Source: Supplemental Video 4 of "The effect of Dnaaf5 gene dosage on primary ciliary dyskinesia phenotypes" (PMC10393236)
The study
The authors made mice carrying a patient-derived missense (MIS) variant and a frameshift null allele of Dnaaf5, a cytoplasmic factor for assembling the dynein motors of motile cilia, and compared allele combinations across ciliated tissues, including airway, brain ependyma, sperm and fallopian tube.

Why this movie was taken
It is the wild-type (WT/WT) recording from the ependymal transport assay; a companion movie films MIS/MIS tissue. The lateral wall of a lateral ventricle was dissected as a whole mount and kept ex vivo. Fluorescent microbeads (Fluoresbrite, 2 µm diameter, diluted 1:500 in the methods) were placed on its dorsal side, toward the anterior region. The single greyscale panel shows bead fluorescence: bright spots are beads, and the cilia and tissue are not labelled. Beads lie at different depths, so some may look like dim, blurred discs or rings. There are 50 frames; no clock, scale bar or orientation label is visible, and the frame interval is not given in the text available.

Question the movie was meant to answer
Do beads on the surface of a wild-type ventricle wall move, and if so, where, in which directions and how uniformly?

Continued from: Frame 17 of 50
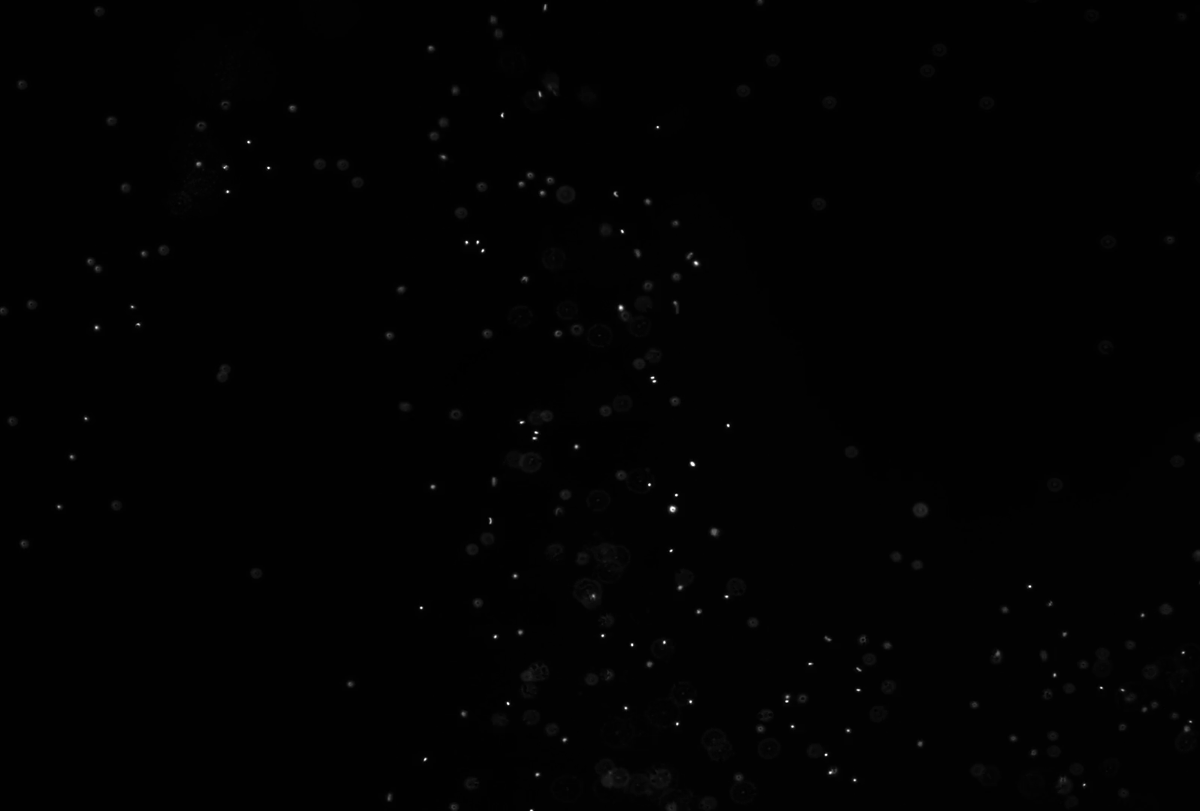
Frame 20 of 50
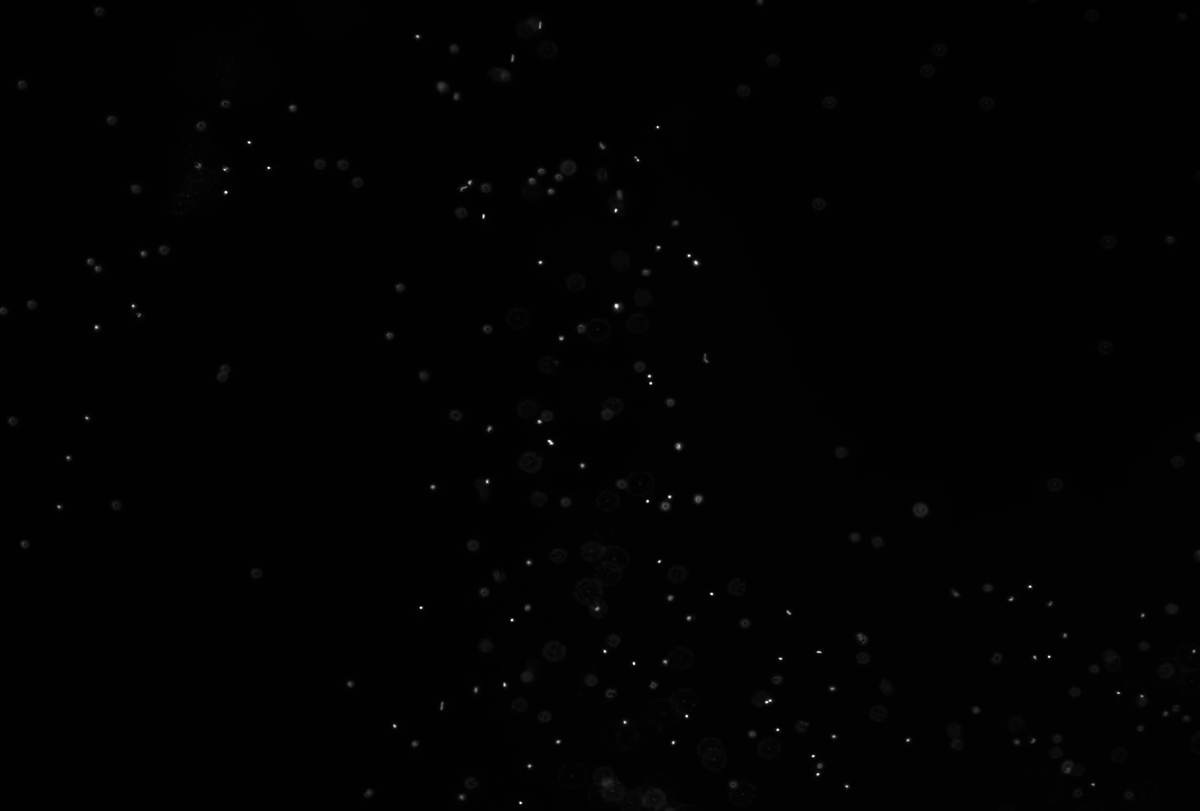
Cilia on both flanks probably still propel and shake beads, and the shaking is most evident where transport is fastest. On the opposite flank, an outer bead that was a point becomes a hook, then an arc, then a hook while advancing with long steps. A rigid doublet would not draw such curves, so a curved path during exposure is likelier, favouring beat-by-beat displacement.

The fast-flank trio smears again, but two members accelerate and keep bending while the third stays compact and holds a shorter, nearly even step. Propulsion and shaking therefore differ over a few bead spacings, across the surface or with depth, and flow quickens toward the narrow end.

Just inside, one sharp bead slides straight across, a close pair moves inward and backward, and the next bead retreats, so the eddy persists. Two blurred beads from the corner side also move quickly toward the band, showing that out-of-focus fluid is drawn in, while others in the corner group still head away.

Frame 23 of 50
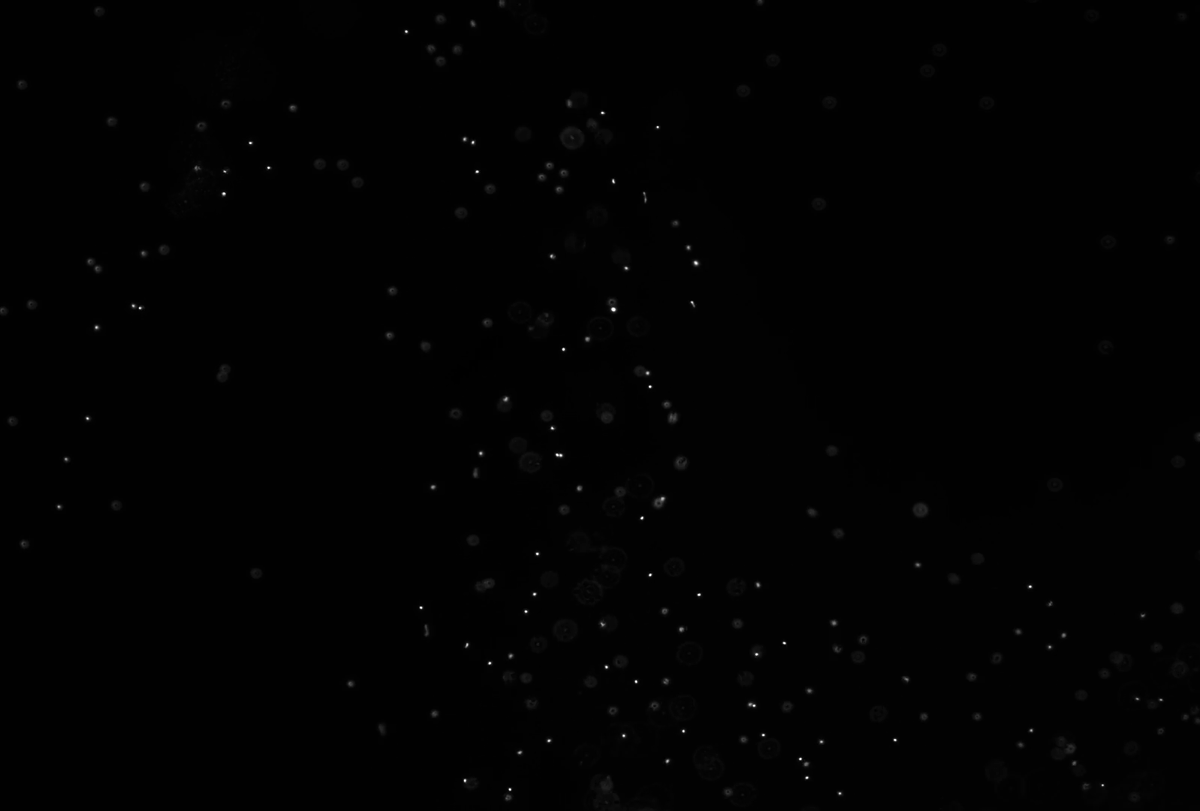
Ependymal cilia on both flanks still keep the wild-type eddies turning. Four beads ranged across the fast flank advance together in parallel: the outermost takes the longest, nearly even steps, the second about two-thirds as long, and the inner two about one-third. This is the clearest sign yet that propulsion is strongest near the margin.

Toward the narrow end, sharp beads from both sides slide inward toward each other, while central beads just behind them move backward. One arrives sharpening, whereas two blurred beads on the opposite flank defocus further as they advance, so circulation probably includes vertical motion. Just inside that flank, a close pair pulls apart, one member edging forward and the other backward, marking the boundary between currents.

The fast-flank trio smears, then returns to points together, again suggesting local ciliary shaking. Its third member now keeps pace, so the speed difference I noted was temporary. On the opposite flank, an outer bead slows near a stuck one, perhaps obstructed or moving into slower fluid. The corner group stays divided.

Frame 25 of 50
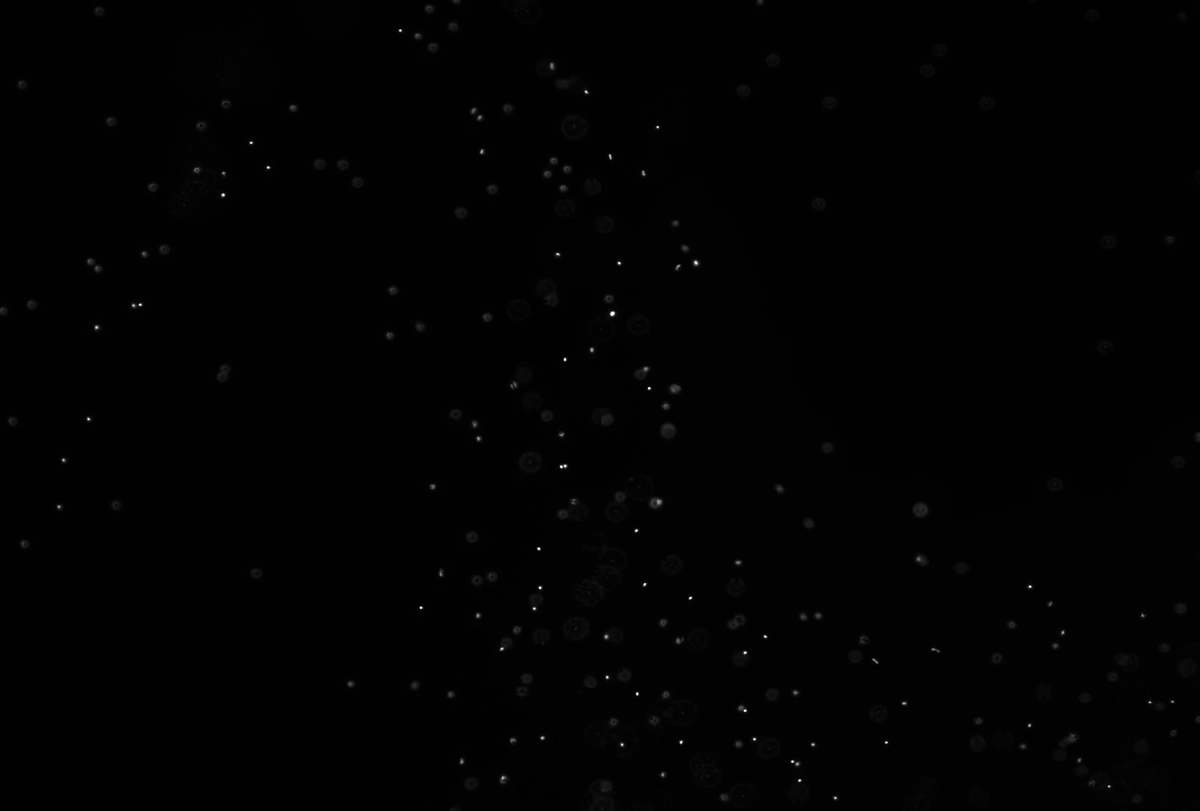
Ependymal cilia still propel fluid along both flanks, and the flow is probably steeply layered beside the active margin. On the fast flank, a smeared bead comes up behind a sharp one, draws level only a few bead widths away and pulls ahead, taking steps about three times as long. With so little sideways separation, the beads probably lie at different heights above the beating cilia, so depth deserves more weight than I recently gave it. On the corner side, another bead similarly overtakes its neighbour on the way to the band.

On the opposite flank, an outer bead beside a stuck one moves past it without stopping, which argues against lasting obstruction there.

The eddies keep their form: sharp beads just inside either flank slide inward, while central beads drift backward. Toward the narrow end, a leading bead again takes the longest steps, and a strongly defocused bead moves forward too, so the deeper or shallower counterflow I inferred there is not general.

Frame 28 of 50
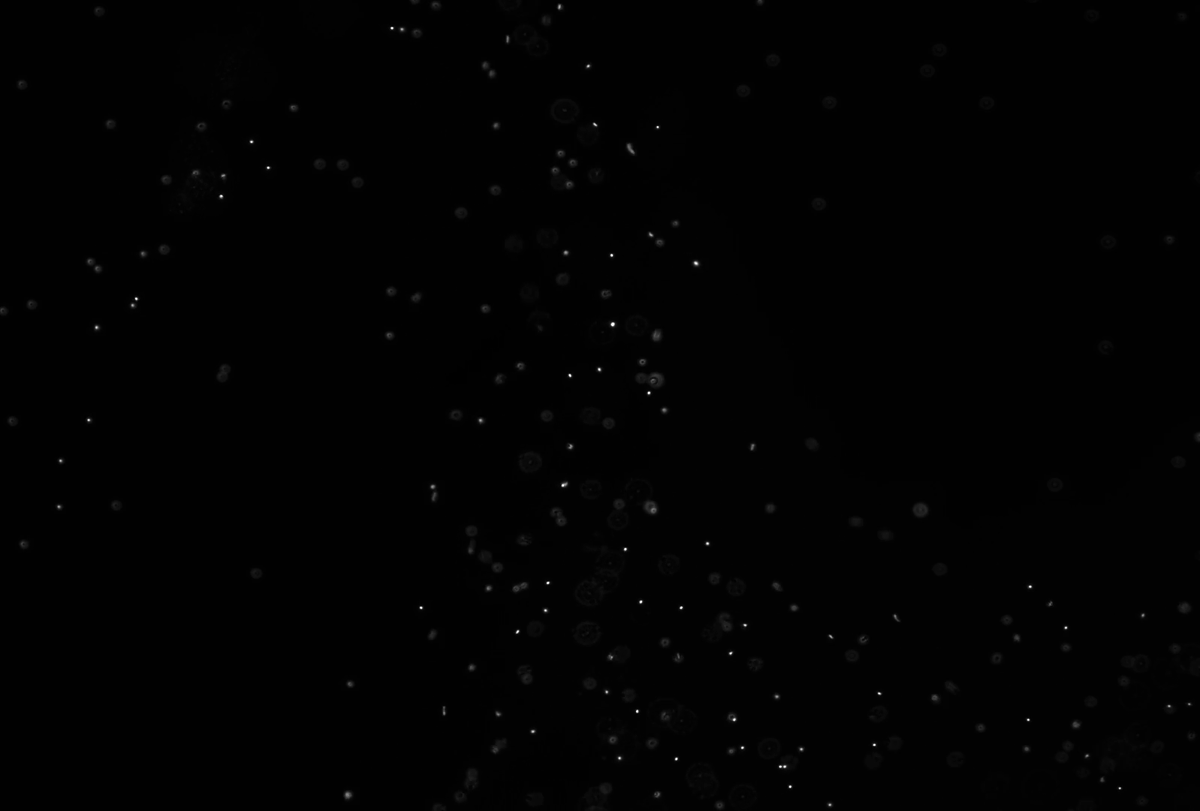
The ependymal streams probably meet and divide near the narrow end, which would explain how the interior return flow begins. There, sharp beads from the two flanks slide toward each other. Just ahead of them, a cluster of four central beads creeps forward while keeping its arrangement, as does a large defocused bead. Just behind, a bright central bead slips backward with the rest of the interior. That same bead travelled forward inside the opposite flank until about frame 19, then turned through roughly 150°, so it traces the turn itself. Part of the fluid thus leaves the field and part turns back.

Propulsion remains strong along the margins. A bead on the fast flank takes three similar long steps and draws up to a stationary, probably stuck bead. On the opposite flank, two blurred beads advance close beside a sharp one drifting slightly backward, so forward and return layers may overlap in depth there. A bead nearer the narrow end speeds up and smears into a curve, again consistent with uneven ciliary pushing. The corner group still divides.

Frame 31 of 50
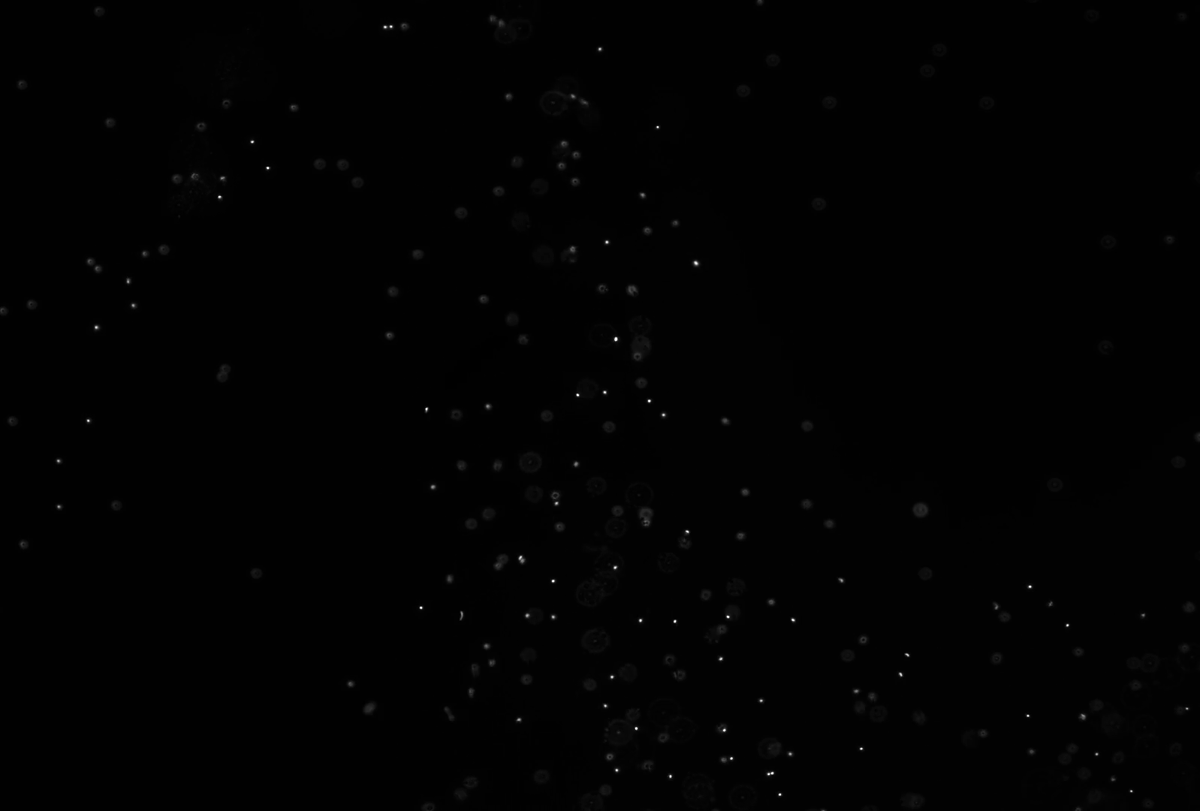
Ependymal cilia probably still pump at undiminished strength along the margins. On the fast flank, the bead that had drawn up to a stuck one now swings around its outer side and lengthens its steps, so the obstacle deflects it without trapping it. Nearer the broad end, a bead keeps a long, nearly even step while smearing and curving, as uneven ciliary pushes would do. Such sustained speed late in the movie further weakens residual deposition flow.

Two blurred corner beads travel side by side toward the band and sharpen together, so this inflow probably rises or sinks as it crosses the wall. Along the opposite flank, steps shorten inward until beads slide across and then turn back; central beads keep retreating. Near the narrow end, a smeared bead almost catches a slower one.

Well outside the fast flank, one member of a close pair creeps away forward while its partner stays, so weak flow probably reaches there too, and its still neighbours are more likely stuck.

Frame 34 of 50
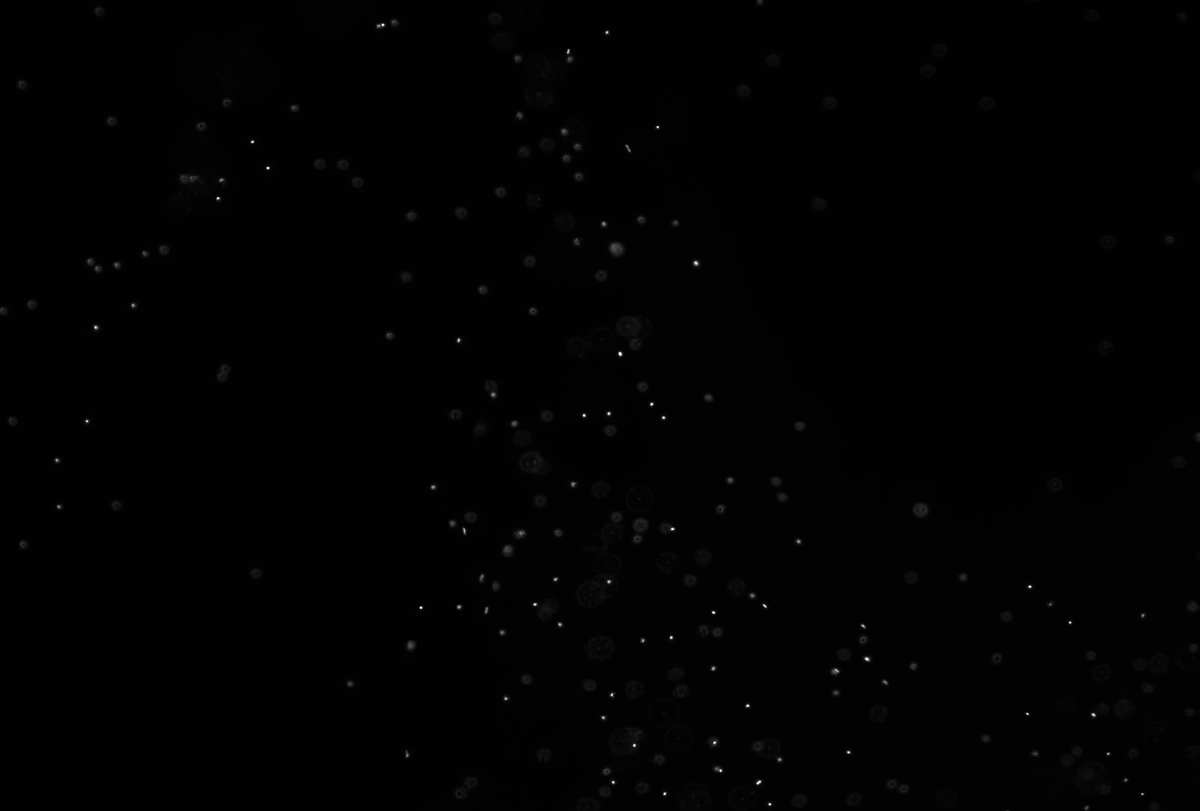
Ependymal cilia probably push hardest along a limited stretch of the fast flank, with fluid spreading inward beyond it. The bead that swung around the stuck one now shortens its steps as it curves inward, and its smear fades from hook to dash to point. Followers keep long, nearly even steps, and one stays bent throughout. Speed and shaking thus decline together, as expected if the bead is leaving the active cilia, sideways or in depth. Flow therefore does not quicken toward the narrow end along every path, as I had suggested for this flank.

The flank also draws fluid from outside the band: a blurred bead there moves forward and inward, brightening, while its neighbour stays put.

The eddy beside this flank is now traced by a single bead: it rode forward just inside the flank around frames 12–16, crossed inward, retreated, and is sliding back toward the flank after turning through more than half a circle. Nearby, two sharp neighbours separate, one advancing and the other slipping backward and inward, marking the eddy's boundary. Central beads retreat evenly, while the four-bead cluster nearer the narrow end creeps forward intact, so the stream still divides there. On the opposite flank, beads keep advancing obliquely inward.

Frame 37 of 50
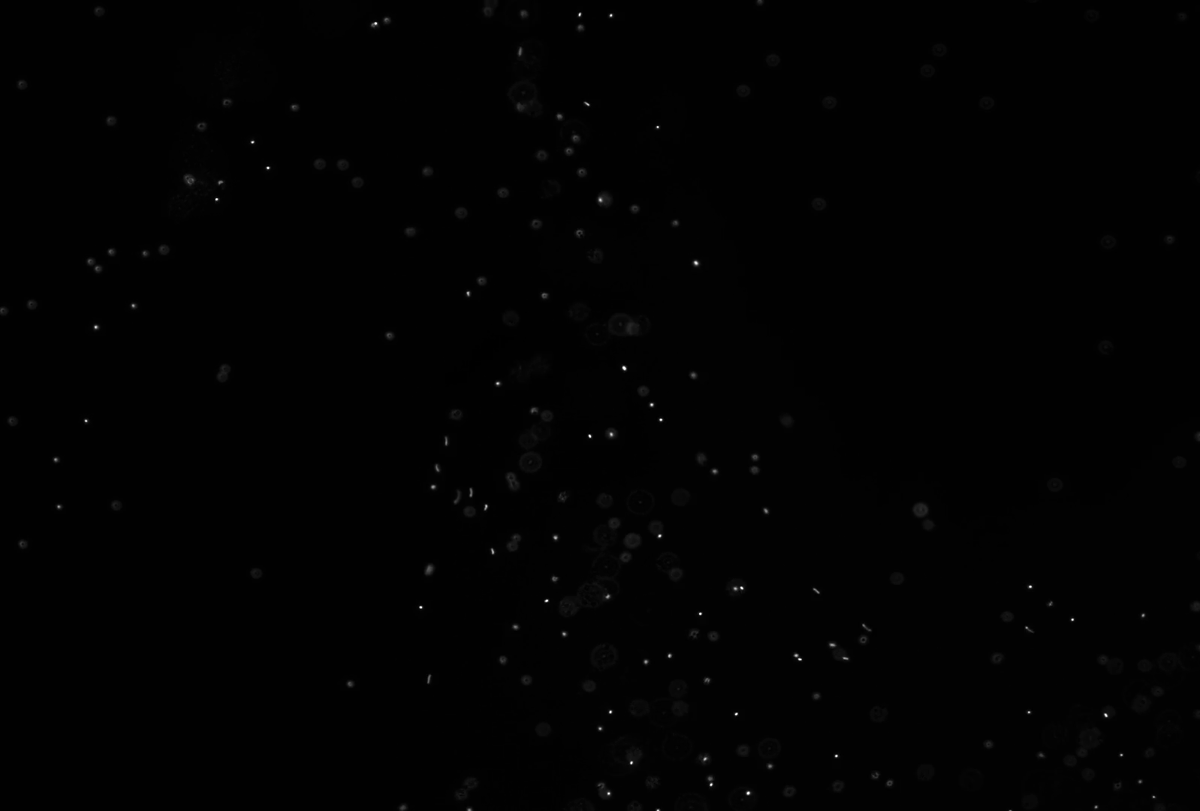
Ependymal cilia keep pumping along the same stretch of the fast flank, where several beads now smear into dashes and arcs as they pass. One goes from a point to a long, curved streak and draws level with a neighbour ahead of it. That neighbour has stepped less far, so local ciliary forcing again seems to go with speed.

Depth clearly matters as well. Toward the narrow end, a strongly blurred bead advances about twice as fast as a sharp one until their images overlap. Overlapping beads must sit at different heights, so fluid speed probably changes vertically there. In the interior, a sharp bead slips backward across a blurred disc that barely moves, which suggests the return current is also layered, unless the disc is stuck.

The four-bead cluster no longer creeps forward intact: its leader pulls ahead while the rear beads lag, as expected where the forward stream speeds up beyond the dividing region.

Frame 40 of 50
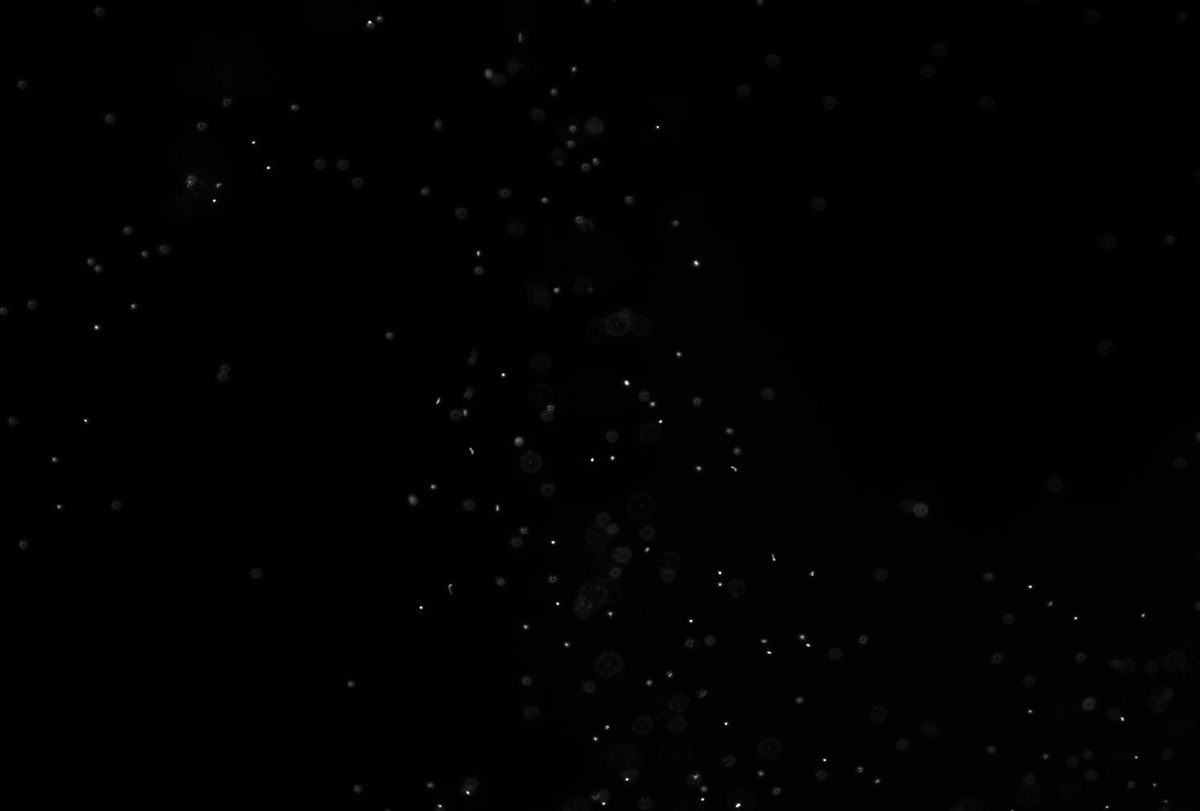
Ependymal cilia on both flanks still set up steep shear, now measurable between close neighbours. On the opposite flank, two adjoining beads start side by side across the band; the outer one takes steps more than half again as long, so the pair swings round until one leads the other, and a second pair farther out also stretches apart. The first pair separates as it moves off a blurred disc that stays behind, so that disc is probably stuck or in nearly still fluid.

On the fast flank, a smeared, hooked bead keeps long, nearly even steps. Farther along, one blurred bead overtakes a sharper neighbour, and another loses focus as it curves inward, so fluid probably changes depth as it leaves the margin.

Two interior beads retreat side by side in equal steps, keeping their spacing. The return current is therefore locally uniform and steady, unlike the sheared flanks. Recirculation would give this, but so would a patch of aligned cilia beating the other way: in third-ventricle explants, directly opposed streams overlie oppositely beating cilia (PMC7017332). Uniformity alone does not choose between them.

